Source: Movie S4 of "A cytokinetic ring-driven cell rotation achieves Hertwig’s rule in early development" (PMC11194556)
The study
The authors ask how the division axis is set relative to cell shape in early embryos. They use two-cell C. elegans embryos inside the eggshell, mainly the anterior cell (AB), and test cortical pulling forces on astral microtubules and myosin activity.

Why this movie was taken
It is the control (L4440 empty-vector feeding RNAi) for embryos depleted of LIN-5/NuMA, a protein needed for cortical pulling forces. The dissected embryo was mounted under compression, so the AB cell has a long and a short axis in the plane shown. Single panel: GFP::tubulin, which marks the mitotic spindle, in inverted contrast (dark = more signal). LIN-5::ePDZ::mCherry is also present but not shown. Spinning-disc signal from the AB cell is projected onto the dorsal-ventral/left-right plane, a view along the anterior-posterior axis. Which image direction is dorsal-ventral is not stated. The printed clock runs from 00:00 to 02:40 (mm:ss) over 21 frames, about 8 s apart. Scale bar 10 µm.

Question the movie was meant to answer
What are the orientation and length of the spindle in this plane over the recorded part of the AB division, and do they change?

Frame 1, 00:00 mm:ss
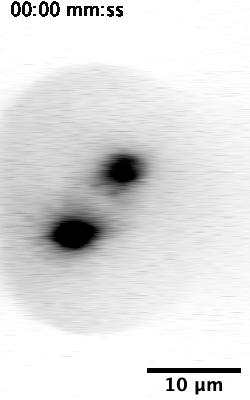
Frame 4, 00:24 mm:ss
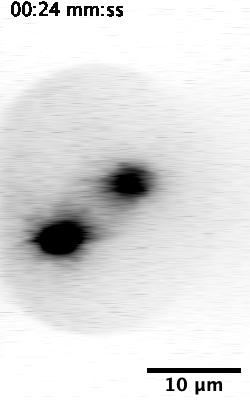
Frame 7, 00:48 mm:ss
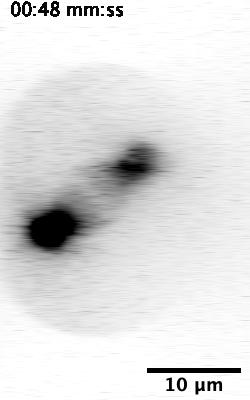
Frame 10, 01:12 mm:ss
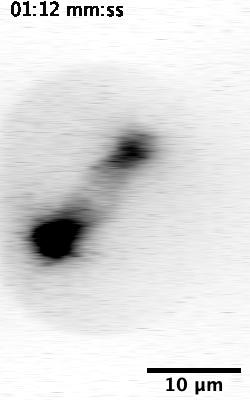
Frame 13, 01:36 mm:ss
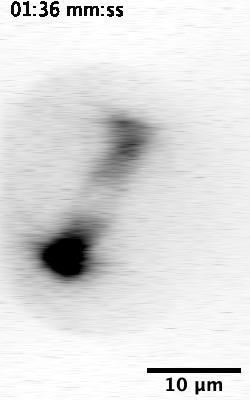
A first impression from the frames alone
The spindle first elongates almost only along the cell's short axis, then switches to the long axis. By eye, the pole-to-pole component along the short axis grows from about 5 to about 9.5 µm by 01:04, while the long-axis component stays near 5.5-7.5 µm. From 01:12 the pattern reverses: the long-axis component climbs to about 16 µm and the short-axis one collapses to near zero. The early turn away from the long axis is therefore not just rocking, because early pole separation is directed along the compressed axis. Smooth shape-following would not predict this. One guess is that early asters pull mainly on the nearest cortex, on the flattened faces, and that long-axis torque wins only once the asters reach the cell ends or the pulling pattern changes. Early cortical flow, or an inherited centrosome axis combined with midzone sliding, could also do it. Depth is the stretched axis here, so the true tilt is less certain than the change in direction.

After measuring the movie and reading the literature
Spindle tilts to short axis, then swings back
In one squeezed two-cell worm embryo, the dividing front cell's spindle first tilts and lengthens towards the narrow direction and then swings to the wide one; the source paper already explains both directions, and whether the first tilt is more than random rocking is not shown.

What cannot be tested comes first: S4 shows no chromosomes, cortex or anterior-posterior motion, so the force behind the early tilt and the start of anaphase are inferred. The test for a directed early turn came out negative (p = 0.36 and 0.22).

The reader's numbers hold in this one embryo. From 0 to 64 s the spindle's short-axis component rises from 5.2 to 9.4 µm while its long-axis component stays between 5.4 and 7.3 µm. From 72 s the long-axis component climbs to 16.4 µm and the short-axis one falls to about 1 µm. A fit allowing for the saturated pole gives 5.2 to 8.2 µm with the same shape. Drift, repeated frames and depth scale do not explain it.

The meaning is narrower. Length grows only 2-3 µm in this period, and much of the short-axis gain is a turn of 15-19 degrees, mostly in frames 2-4; the spindle then stays at 52-58 degrees. 'Not just rocking' is unproven.

The late swing is present in all three control movies (S4, S2, S7). The early turn is not. Measured from the shortest spindle, S7 gains 2.0 µm on the short axis and 0.6 µm on the long axis with only a 5-degree turn; S2 gains mostly on the long axis and turns 12 degrees the other way. The S2 anterior-posterior component stays at 2.2-3.5 µm until its swing. In nmy-2(ts) S8, growth is along the short axis, but that spindle already pointed there. S3 is aligned throughout and S6 lies on the short axis until a late swing.

The best explanation is the source paper's. Cortical pulling through LIN-5 favours the short axis; tension in the emerging ring then rotates the cell until the spindle meets the long axis. Fig. 4A and 4B draw these two opposite torques, and ring and spindle turn together. A LIN-5 spot at the flattened cortex in a short-axis control (Fig. S3) fits poles close to that face, but the authors leave its nature open. The reader's 'nearest cortex' guess is close to this and fits the anticentering effect of cortical pulling in the one-cell embryo. The idea that asters reaching the cell ends supply the long-axis torque is not supported; the paper attributes it to the ring.

Fig. 2B, whose stills appear to be this embryo, plots 20 controls, and some traces move outward before swinging back. The paper places the short-axis effect in metaphase and does not split growth by axis. Whether the turn persists into early lengthening is the one point left, with weak support. The finding is real, largely explained in print, and of low interest.

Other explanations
1. Random pole fluctuation plus slow lengthening (about 50% for the early turn itself). For: p = 0.36 and 0.22; 0 of 2 other controls clearly repeat it; S2 turns the other way. Against: short-axis slope is steady and 52-58 deg is held for 40 s. It overlaps the main explanation, since the paper treats the fluctuations as a sign of cortical pulling.
2. Depth-scale or saturation artefact (under 5%). Against: two methods agree; brightness follows depth; rescaling keeps the turn.
3. Hidden anterior-posterior tilt (about 5-10% as a contributor). S4 cannot test it. In S2, where it can be measured, the anterior-posterior component stayed at 2.2-3.5 µm until the swing, so it was not a large hidden growth there.
4. Inherited centrosome axis plus midzone sliding (about 10%). Predicts fixed-axis growth: roughly frames 4-9 of S4 and S7 and S8 before their swings, but not frames 2-4 of S4.
5. Early cortical flow or whole-cell rotation to the short axis (about 10%). No cortex channel in S4; the supplement considers spindle rotation against a static cortex likely in pulling-dominated cells.
The rivals are not exclusive.

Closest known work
Nearest: PMC11194556 (source, opened). Same embryo, same two directions and same forces; differs in assigning the short-axis effect to metaphase and not plotting components. What is left as new is only whether the short-axis turn continues during early lengthening in oblique controls.
PMC5071606 (opened, passages): one-cell C. elegans spindle; cortical force generators act against centring because net pull rises as a centrosome nears the cortex; rocking begins at anaphase onset. Same principle as the reader's 'nearest cortex' guess; different cell, no axis switch.
PMC7394549 (opened, passages): AB division in mildly compressed and uncompressed embryos; concerns the later spindle skew from chiral flows.
PMC8691831, PMC7521479, PMC2924899: search results only, not opened.

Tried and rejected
Tracking method, saturation, drift, frame repeats and depth scale: none removes the effect. Directed trend against sign-flip steps: not significant in S4, S7, S2 or S8. Re-aligning movies to the shortest spindle: S7 becomes partly similar, S2 is opposite; the window was chosen after the fact. Matching by fitted length gave only 2-3 frames in S7 and S2, too few. Anterior-posterior check in S2: no large hidden growth before the swing. Kymograph for anaphase timing: no reliable onset. A check tracker rejected for the main movie and late S8. S6 was judged by eye only, because its membrane GFP surrounds the poles. Needed but cannot be run on S4: chromosome timing, cortex or ring channel, 3D poles.

